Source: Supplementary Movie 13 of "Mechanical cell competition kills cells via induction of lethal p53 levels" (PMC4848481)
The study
The authors grow MDCK (dog kidney epithelial) cells of different genotypes together or alone, film them for days, and test what crowding and the stress-response protein p53 do in how the populations interact.

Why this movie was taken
It compares wild-type cells grown with p53-knockout cells to wild-type cells grown alone, all with Nutlin-3 (8 µM), an MDM2 inhibitor used here at a low dose to raise p53 mildly. Left panel: GFP-labelled wild-type cells mixed with unlabelled p53-/- cells, which lack functional p53. Right panel: GFP-labelled wild-type cells only. Green is a nuclear GFP marker that identifies wild-type cells; it does not report p53 level or cell death. Grey is transmitted light and shows all cells. Live imaging used a 10x air objective. The printed clock (left panel) runs from 2 to 149 hours over 46 frames, about 3.3 h apart on average. No scale bar is visible in the frames supplied.

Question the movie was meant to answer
With Nutlin-3 present, how do the number, arrangement and shape of wild-type cells change over time, and does this differ between mixed and pure cultures?

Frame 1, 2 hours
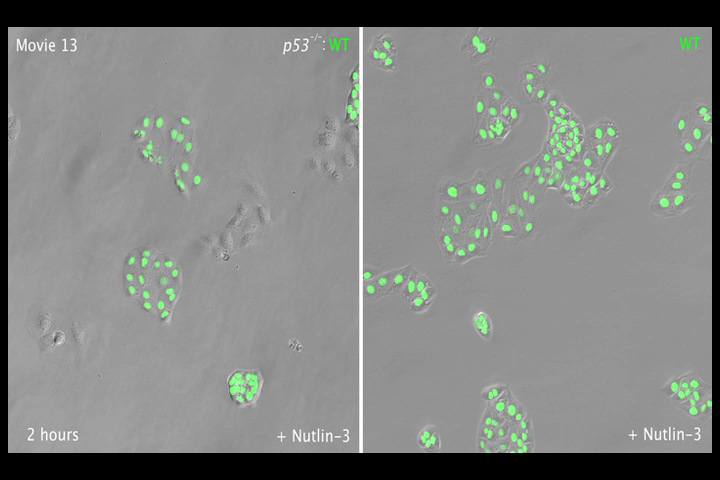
MDCK cells are kidney epithelial cells that adhere through cadherin junctions, crawl and divide as cohesive islands, and normally slow their proliferation as they become crowded. In wild-type cells, MDM2 keeps p53 low by binding it and marking it for degradation. Nutlin-3 blocks that binding, so p53 should rise mildly here; in other work, p53 can slow the cell cycle or, at higher levels, trigger death. The p53-/- cells lack this response, so the drug should create a p53 difference between neighbours in the mixed culture but not in the pure one. The experiment asks whether wild-type cells with raised p53 fare differently beside cells without it.

At 2 hours both cultures are sparse, and crowding is only local. In the mixed culture, wild-type cells form a few small islands, marked by nuclear GFP, and the unlabelled p53-/- cells sit in separate loose groups; the two genotypes mostly do not touch, so little contact-dependent competition is likely yet. The pure culture starts with more wild-type cells, so later changes should be judged against each starting number. Its cells are mostly well spread with widely spaced nuclei, but one cluster is already tightly packed, probably reflecting how it was seeded or grew. Bare substrate leaves both populations room to expand.

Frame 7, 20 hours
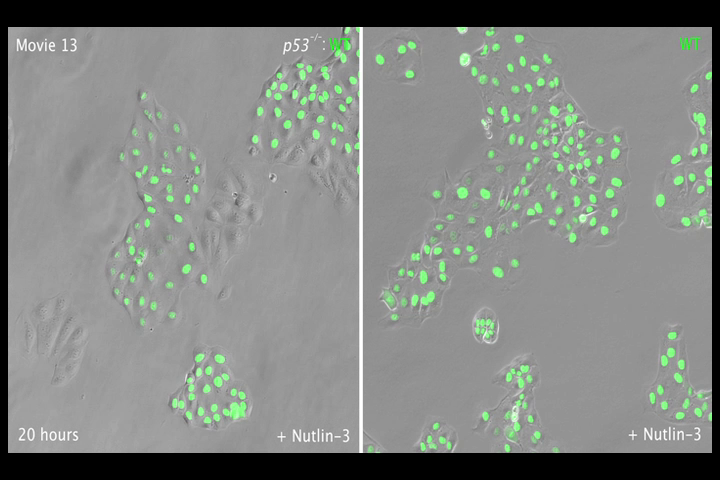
Wild-type cells are still dividing and spreading in both cultures, so this Nutlin-3 dose has not imposed a general arrest. The compact island in the mixed culture grows from roughly 15 nuclei to almost 30 while flattening outward, which fits division plus lamellipodial crawling into free substrate. Some of the gain elsewhere is cells moving into view, as with the large colony entering near the knockout cells.

Islands also fuse. Two wild-type islands in the mixed culture join by about 11–14 hours, and the pure culture's upper groups merge with the one entering at the side into one larger colony, probably by forming new cadherin junctions where their edges meet; other pure groups are still separate at 20 hours. The initially packed pure cluster loosens as its cells spread, relieving its early crowding, although one small island stays compact. A few bright, rounded bodies persist at one margin of the pure culture, probably dead cells. The pure culture barely changes between 5 and 8 hours and between 17 and 20, so its frames may be less evenly spaced than the clock implies.

Wild-type cells now border p53-/- cells in two places, but they show no obvious compaction or loss there. Contact alone has not yet had a visible effect while space remains.

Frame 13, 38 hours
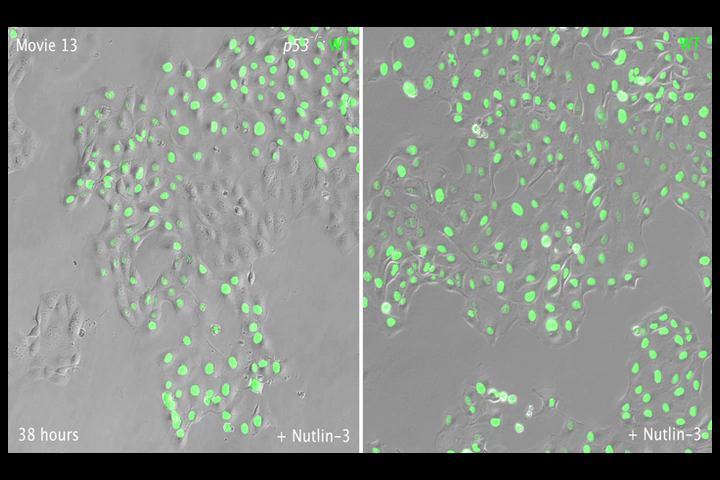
Both cultures are changing from islands into broader sheets, with wild-type cells still spreading more than they pack. In the mixed culture, the large wild-type colony advances into the elongated island by about 26–29 hours, and the compact island flattens and links to it by about 32 hours, probably as crawling edge cells form junctions on contact. The p53-/- cells between them multiply and join into a larger patch, now with long wild-type borders. Wild-type cells of the elongated island migrate away from that patch: their free edge advances by about a sixth of the field's width, and a bare hole tears open behind them by 35–38 hours. Their nuclei are denser near this leading edge than beside the knockout cells. They could be retreating from contact or simply crawling into open space; compression is not evident yet.

In the pure culture, the last compact island opens out and merges by about 26 hours. Some cells acquire very large nuclei, as expected if mild p53 activation slows division while growth continues, but the typical nuclear size hardly changes, so most of the flattening is probably spreading. Scattered bright, rounded cells are mitotic or dying, so some loss is possible without knockout neighbours. Free substrate still limits crowding.

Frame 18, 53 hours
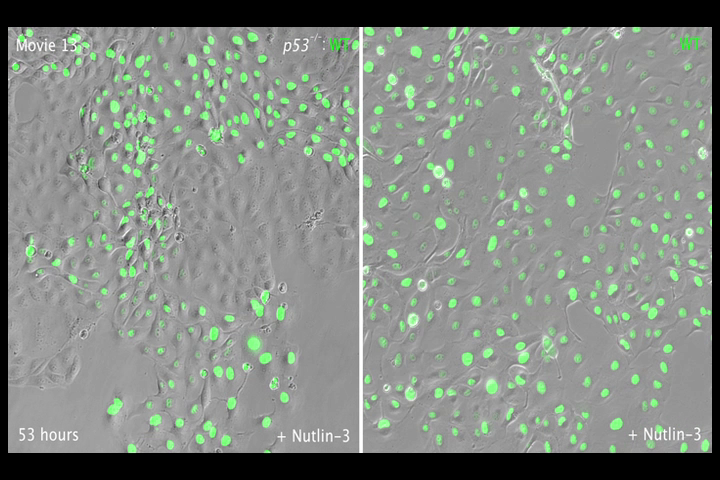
Wild-type cells are now caught between two fronts of p53-/- cells, the first local sign of competition. Until about 50 hours the wild-type strip keeps moving away from the central knockout patch, its leading edge crossing bare substrate almost to the edge of view. A second group of knockout cells then spreads over the ground on its far side, and by 53 hours the strip's retreat has reversed. Its cells align by about 47–50 hours; by 53 hours it is narrower, with clumped, irregular nuclei and granular debris, probably from dying cells. The strip still separates the two p53-/- groups, while the bare hole between it and the central patch closes. Wild-type cells bordering free substrate stay flat with large nuclei, so Nutlin-3 alone does not explain the compaction. Contact may drive the retreat, but free spreading could too. The knockout cells probably press on neighbours by proliferating and crawling, and crowding could raise wild-type p53 further, but neither force nor p53 is measured here. Some debris also lies within the knockout patch, so death is not exclusive to wild-type cells.

In the pure culture, wild-type cells nearly close their sheet by about 50 hours, yet nuclei remain widely spaced. Scattered rounded cells continue to appear, without comparable local collapse.

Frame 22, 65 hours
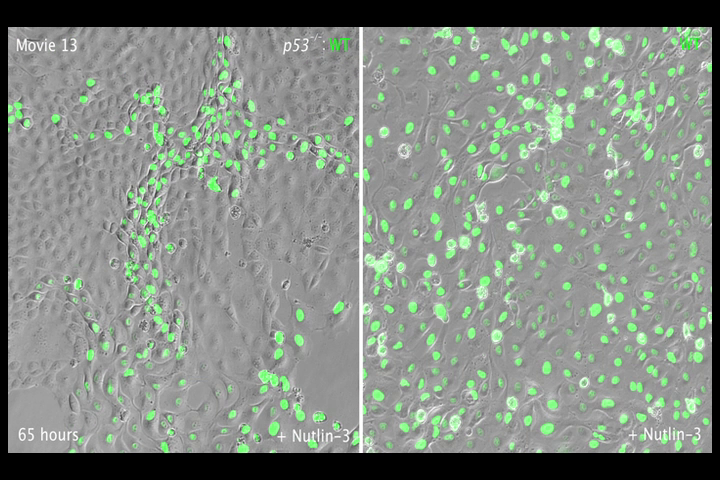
Knockout cells now squeeze the wild-type population from several sides, turning what was a broad colony at 53 hours into branching, narrow strips. Dense, cobblestone p53-/- cells advance from both flanks of that colony; it tapers by 59–62 hours and is only a few cells wide at one end by 65 hours. The wild-type cells between them align, with small, closely packed nuclei, while p53-/- cells still cover substrate at their free margin. Proliferation and crawling probably drive this advance. Granular debris and rounded cells in the strips suggest death, but cells may also be pushed out of view, so the loss cannot be assigned to death alone.

The pure culture mostly fills its remaining gap by 62–65 hours, and bright, rounded wild-type cells and clusters become much commoner. Their granular, persistent clumps suggest dying or extruded cells more than mitosis. Nutlin-3, crowding or both may therefore cost wild-type cells without knockout neighbours, but the sheet stays spread; collapse into strips is specific to the mixed culture so far.

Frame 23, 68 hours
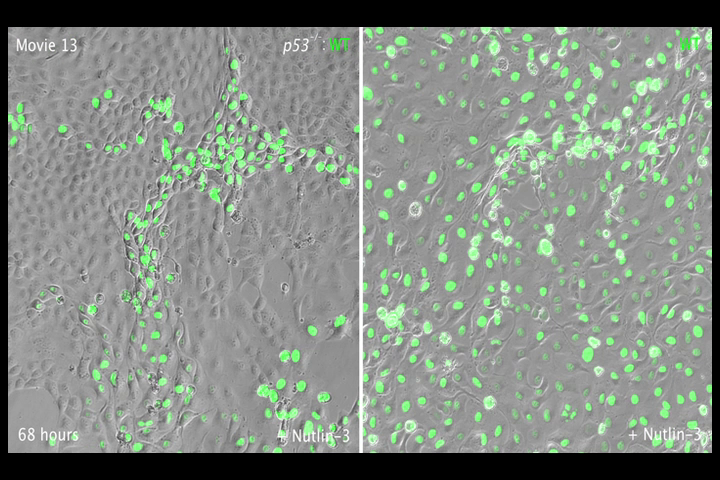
Wild-type cells in the pure culture are moving as a connected sheet and gathering into a local ridge, so local packing does not require knockout neighbours. Rounded cells and their neighbours shift together, but some regions travel farther than others, which suggests real tissue flow even if the field also moved slightly. Where the flow converges, elongated cells bundle in parallel beside clusters of bright, rounded cells, next to a small bare patch. Contractile pulling through junctions could explain both the bundling and the gap, perhaps helped by cell loss; tension is not measured. Many rounded cells persist over 3 h, favouring dying or extruded cells over mitosis, while most of the sheet stays flat and spread.

In the mixed culture, p53-/- cells keep encroaching on the wild-type strips. The upper branch thins, the long strip narrows along its middle, and a side branch is reduced to scattered, partly rounded cells, whereas wild-type cells near free substrate keep large, separated nuclei.

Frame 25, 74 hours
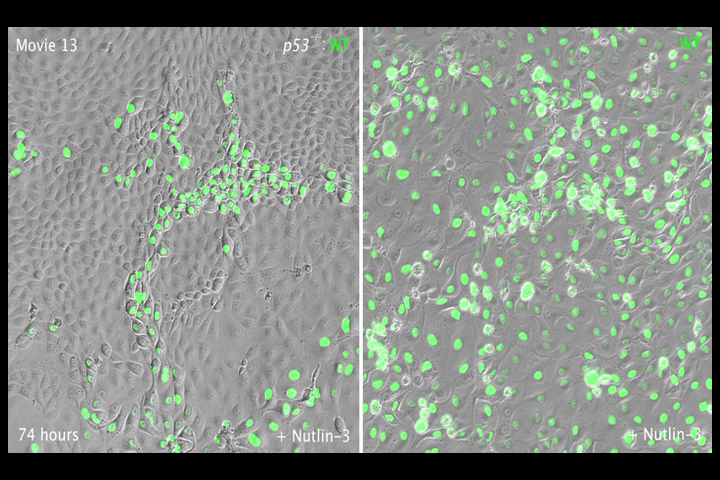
Knockout cells are now pinching the wild-type network apart. The long wild-type strip, several cells wide at 68 hours, is one or two cells wide along much of its length by 74, and the upper branch shrinks to a few nuclei ending in a rounded cell and debris. Where branches meet, wild-type cells survive as a compact knot with small, close nuclei, so confinement has not yet eliminated them. The p53-/- cells above pack into a finer cobblestone, consistent with continued proliferation despite crowding, and those near the far margin fill much of the remaining bare substrate. Some bright-edged cells along the strip lack clear GFP, so nuclear counts alone may overstate wild-type loss.

In the pure culture, wild-type cells close the small gap by 71 hours, probably by crawling and junctional pulling. The ridge then breaks into persistent clumps of rounded cells, probably dying or extruded, while surrounding cells remain a broad, flat sheet. Death therefore appears substantial here too, but the sheet fills its losses with its own cells rather than ceding territory.

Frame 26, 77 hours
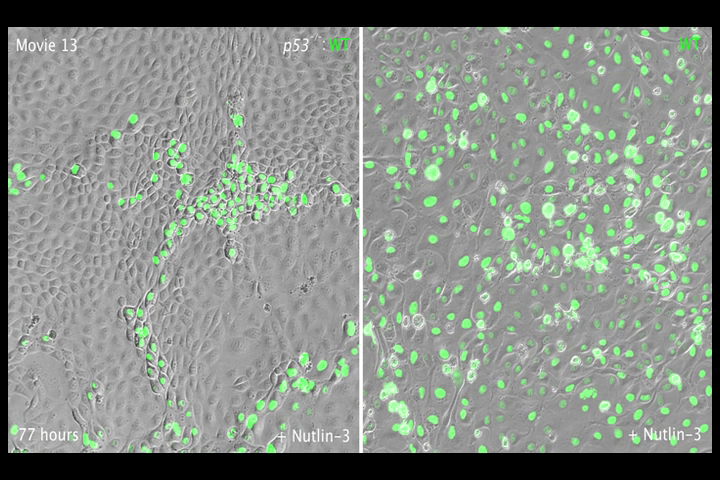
Knockout cells keep dividing the wild-type population into a shrinking network, and compaction now reaches wild-type cells that had been spared. The long strip falls to single file where it leaves the central knot, and its neighbouring chain of bright-edged cells shrinks back to one rounded cell below the knot. The upper branch's last nuclei draw closer to the knot, leaving debris behind. The knot still holds dozens of small, close nuclei, so it probably gathers some retracting cells rather than only losing them to death. Toward the formerly free margin, wild-type cells gather into a diagonal band of elongated cells, probably as p53-/- cells close in, though some may have moved into view.

In the pure culture, the wild-type sheet flows: the persistent rounded clusters are carried farther than nearby flat cells, so this is not only field drift. The bundled ridge loosens, while spread cells maintain an essentially continuous sheet beneath or around the rounded ones.

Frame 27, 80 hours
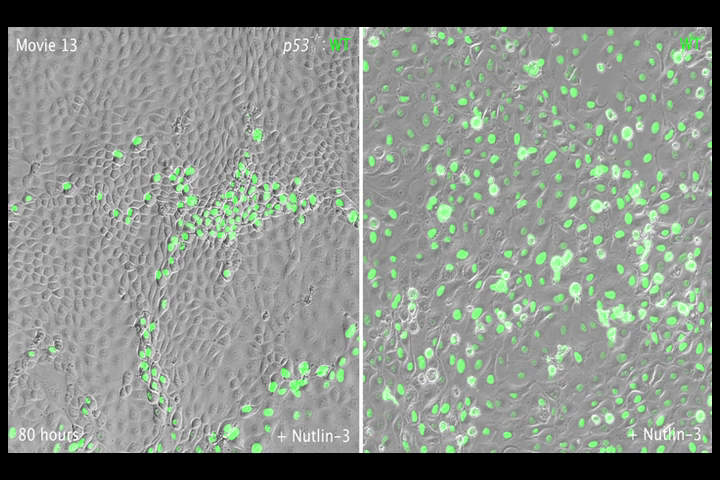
Knockout cells keep narrowing the wild-type corridors, but this interval brings attrition rather than sudden collapse. The two- to three-cell-wide part of the long strip shrinks to about one or two cells, and nearer the knot its nuclei string out in single file. The knot's arm toward the far side thins, yet its core persists as dozens of small, close nuclei. Wild-type cells there may shelter one another, since only those at the edge touch p53-/- cells, but they remain confined and crowded, and in mechanical competition losers are thought to die of crowding even away from the border (PMC8137148). The isolated rounded cell below the knot also remains.

In the pure culture, wild-type cells again move as a sheet. Rounded cells and adjacent flat cells now travel similar distances, farther than the mixed culture's shift, so field drift alone is insufficient. GFP fills several persistent rounded bodies and one cell's tail, consistent with leakage from damaged nuclei and probable death rather than mitosis. Flat cells still cover the substrate around them.

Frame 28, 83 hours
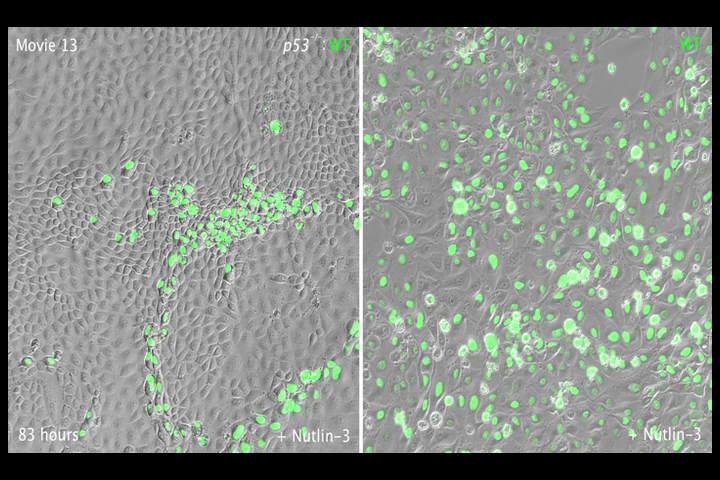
Knockout cells are now reshaping the wild-type network as well as thinning it. The knot flattens into a compact diagonal band that joins the long strip in a smooth arc around the convex edge of the lower p53-/- patch. Strip cells align lengthwise, consistent with compression between two expanding p53-/- sheets, though tension along the strip could also straighten it. The side branch is now mostly scattered nuclei amid cobblestone p53-/- cells, and the rounded wild-type cell beyond the upper branch sits isolated, farther from the knot. Dozens of wild-type cells survive in the knot. Near the far margin, wild-type cells bunch more tightly.

In the pure culture, the sheet shears: most cells in its central and lower regions travel much farther than those alongside. A smooth, apparently bare patch widens near one edge, while large flat cells, some with little GFP, stretch across another region. Uneven pulling through junctions, perhaps with cell loss, probably opens these areas. Rounded, GFP-filled bodies persist, so death probably continues here too, without confinement into strips.

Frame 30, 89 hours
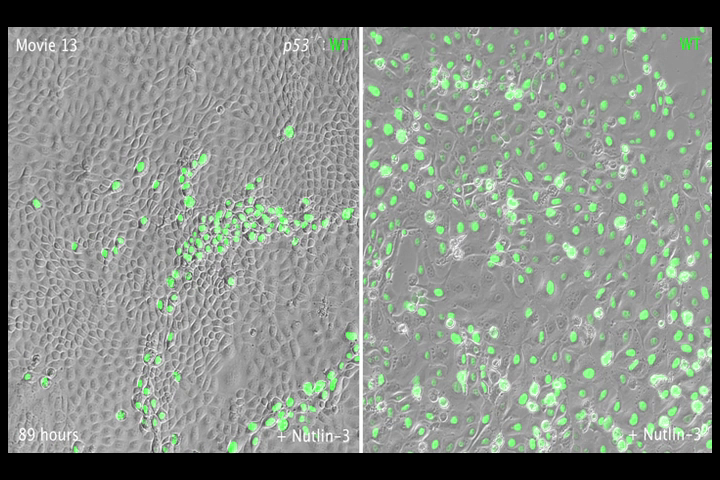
Knockout cells are now breaking the wild-type strip into separate remnants. The long strip, a nearly continuous double file at 83 hours, has a sparse middle by 86 and only scattered nuclei along much of its length by 89. Unlabelled cells lie between those nuclei, so p53-/- cells have probably begun to meet across the strip, although some may be wild-type cells with weak GFP. The cluster beside the knot is drawn into a thin chain leading away from it, as expected if surrounding p53-/- cells squeeze or pull it lengthwise. The knot's core still holds dozens of close nuclei, while the p53-/- cells around it form a finer cobblestone.

In the pure culture, wild-type cells keep flowing as a sheet. By 86 hours the bare patch seen at 83 is larger and a second, sharply edged gap opens at the opposite margin, where the cells are stretched thin. Both are smaller in view by 89 but still present, probably as neighbours crawl and stretch across them and as the sheet carries them along. The central cells become very flat, with few nuclei per area, suggesting that spreading and migration, more than division, fill space lost to tearing or death.

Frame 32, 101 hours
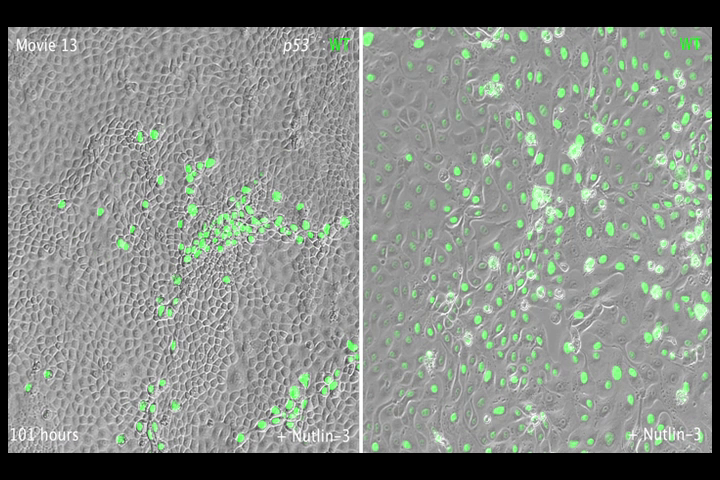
Knockout cells continue to fragment the wild-type network, but the crowded knot again resists complete loss. Between 92 and 101 hours the knot's broad end narrows to a wedge with fewer nuclei, though dozens remain tightly packed. The long strip stays as separated nuclei within p53-/- cobblestone, and the band near the far margin breaks into small groups. Between these remnants, formerly flatter p53-/- cells form a finer mosaic, so continued division is probably raising crowding, although sharper focus exaggerates the borders. Death, extrusion and displacement could each account for the losses.

In the pure culture, the gap that was shrinking at 89 hours is still open at 92, as a smooth, rounded patch beside bundled cells. By 101 hours, spread cells with fainter GFP occupy much of the sheet and no comparable gap is visible. Rounded cells are fewer and more clumped, perhaps because debris detached or was carried away. The nine-hour interval and tissue flow prevent tracking individuals, so neither recovery nor net loss is certain.

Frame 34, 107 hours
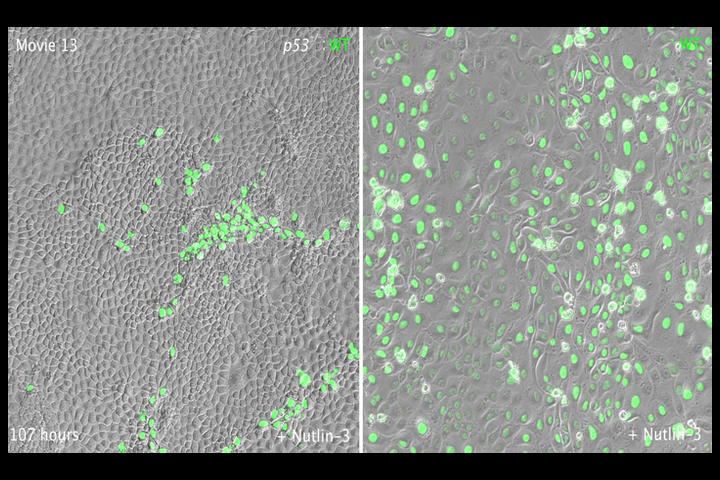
Knockout cells are now picking off wild-type cells at the edges of the network, while the crowded knot holds. Between 101 and 104 hours, a large nucleus above the knot, one beside the long strip and one of an isolated pair disappear. Such abrupt losses fit death or extrusion, though death itself is not resolved. By 107 hours the knot's side arm is thinner, with smaller nuclei, and the group above it contracts into a tight cluster. Dozens of packed wild-type cells remain in the knot, and several single cells also survive among p53-/- neighbours, so contact does not kill quickly or uniformly.

In the pure culture, large rounded bodies and nearby flat nuclei move together across the field, so persistent debris probably stays attached to a moving sheet, although field drift could contribute. Bundled cells bend and radiate around rounded clumps, consistent with local pulling. Cells entering from one side replace those leaving, so changing counts here cannot measure death or growth. The sheet remains broad and flat.

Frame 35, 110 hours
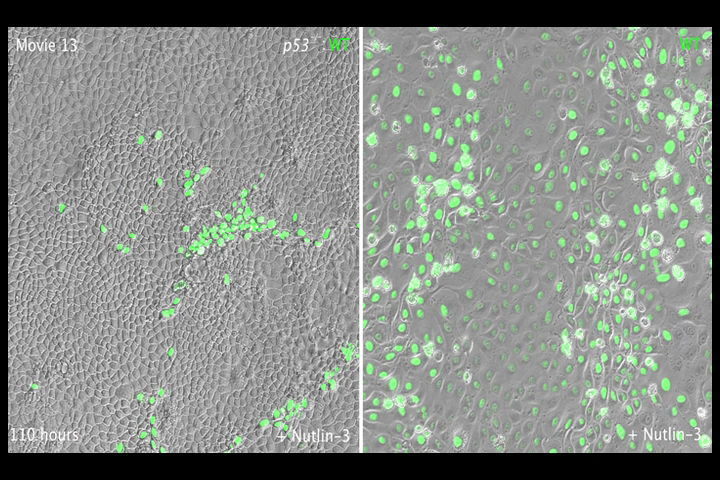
Wild-type cells in the mixed culture are now being lost one at a time, mostly where knockout neighbours surround them. The large nucleus in the group near the far margin disappears, as does the bright one at the end of the knot's side arm. One strip cell below the knot becomes dim and bright-edged, with a granular, hollow look, probably dying rather than moving away. A GFP-positive body above the knot is also gone, but it was absent at 104 hours and present only at 107, so it was probably a detached cell passing over the sheet. The other singles stay almost in place, so gross displacement cannot explain the losses, though extrusion could. The knot keeps dozens of close nuclei, and the p53-/- cobblestone stays continuous where singles vanished.

In the pure culture, the sheet flows sideways, carrying rounded clumps into view and pushing other cells out, and some cells travel at a different angle from the rest. Between the clump-rich, bundled regions, cells with faint GFP stay broad and flat. They probably stretch to keep the sheet covered, as rounded bodies show continuing damage without knockout neighbours.

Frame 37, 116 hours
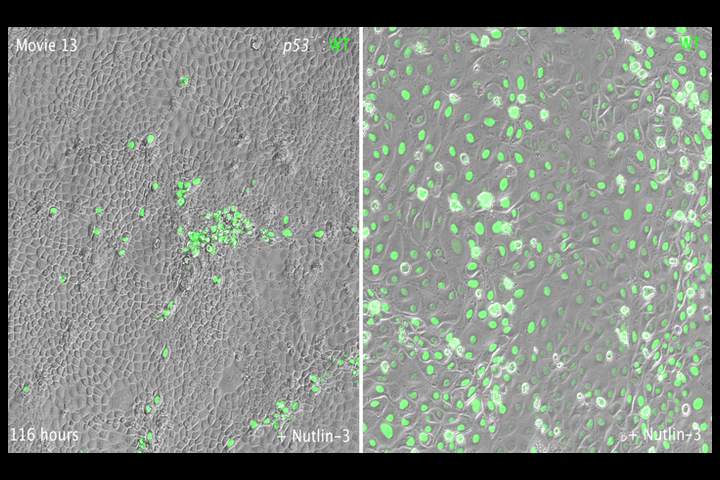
The crowded knot, the wild-type cells' main refuge, is now eroding. Its broad end and upper arm were still lined with nuclei at 113 hours; by 116 that arm is almost gone, the side chain is a few scattered cells, and what remains is a more compact clump. Many of its nuclei look smaller and rougher, consistent with dying or rounding cells, although sharper focus adds to this. The band near the far margin also breaks into smaller fragments, while p53-/- cells stay confluent around the remnants. Dozens of wild-type cells still survive in the knot.

A few GFP-positive singles appear abruptly over the knockout sheet, far from other wild-type cells. These are probably detached cells or debris settling, so the earlier disappearances of isolated nuclei may not all be deaths in place.

In the pure culture, rounded bodies and flat neighbours again travel together, so most debris seems attached to the moving sheet. Broad cells with faint GFP keep it continuous between the clumps.

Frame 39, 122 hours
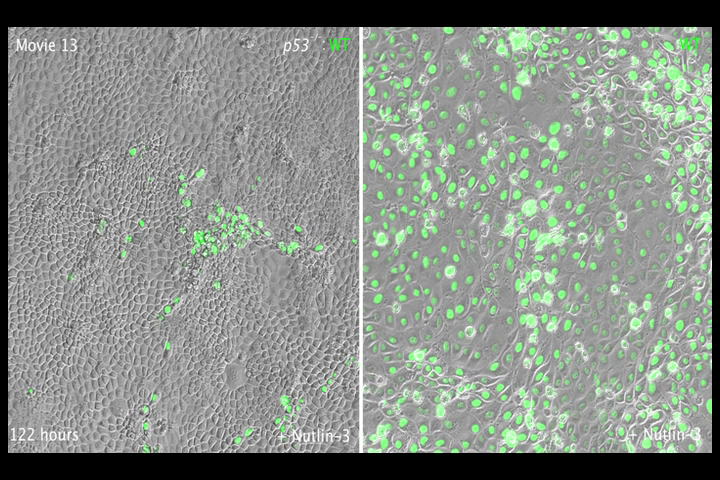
Loss of wild-type cells slows inside the knot but continues around it. The core still holds dozens of close nuclei and is slightly looser than at 116 hours, so the rapid erosion noted then did not carry on. Outside it, the group above thins to a few cells, those beside its far end draw together, and several singles turn hollow or vanish. One single far above the knot is gone by 119 hours, supporting the idea that it was detached debris. The p53-/- sheet stays confluent, and two smooth, out-of-focus patches, already faintly visible from about 101 hours, become more distinct, one of them sharply outlined. They are probably domes: mature MDCK sheets pump fluid beneath themselves and blister, stretching the cells above (PMC10690596). If so, these crowded cells retain junctions and transport, though patches of unusually large, flat cells could look similar.

In the pure culture, wild-type cells flow unevenly. A large rounded body travels mostly sideways while a clump below it also moves well downward, with elongated cells curving around it, so the tissue is shearing, not only drifting. Bundled, clump-rich tissue enters at the upper edge, so the denser nuclei there do not show proliferation.

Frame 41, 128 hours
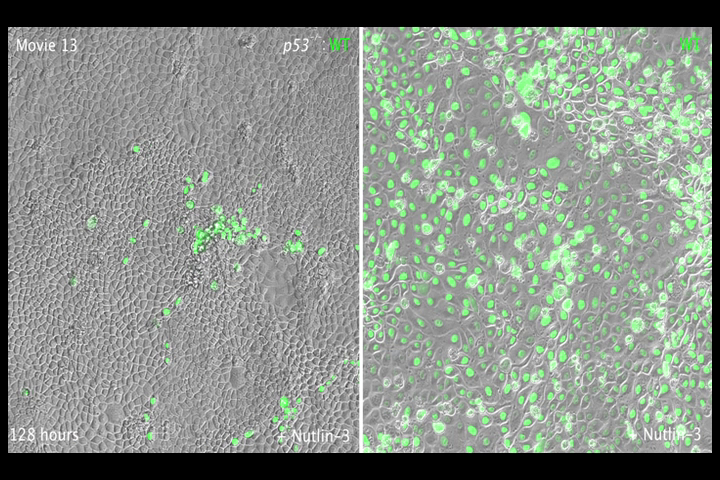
Wild-type cells keep being lost around the knot's rim while its core holds on. The cells bridging the knot to its side cluster largely disappear, leaving the cluster isolated, and granular bodies with little GFP gather at the knot's lower edge by 125 hours and remain at 128. These are probably dead or extruded wild-type cells that have lost their marker. Many outlying singles persist within the p53-/- cobblestone. The smooth patch beside the knot enlarges and another appears near the lower margin, strengthening the dome interpretation and suggesting the crowded knockout sheet still seals and transports fluid.

In the pure culture, the wild-type sheet now converges as it flows. Clump-rich upper tissue advances farther than the cells below, so the flat region between narrows and more cells form a close-packed cobblestone. Cells entering view and division could also raise density. One very large rounded body is no longer recognisable at 128 hours, probably detached or broken up. Dense wild-type tissue can therefore persist here despite ongoing damage.

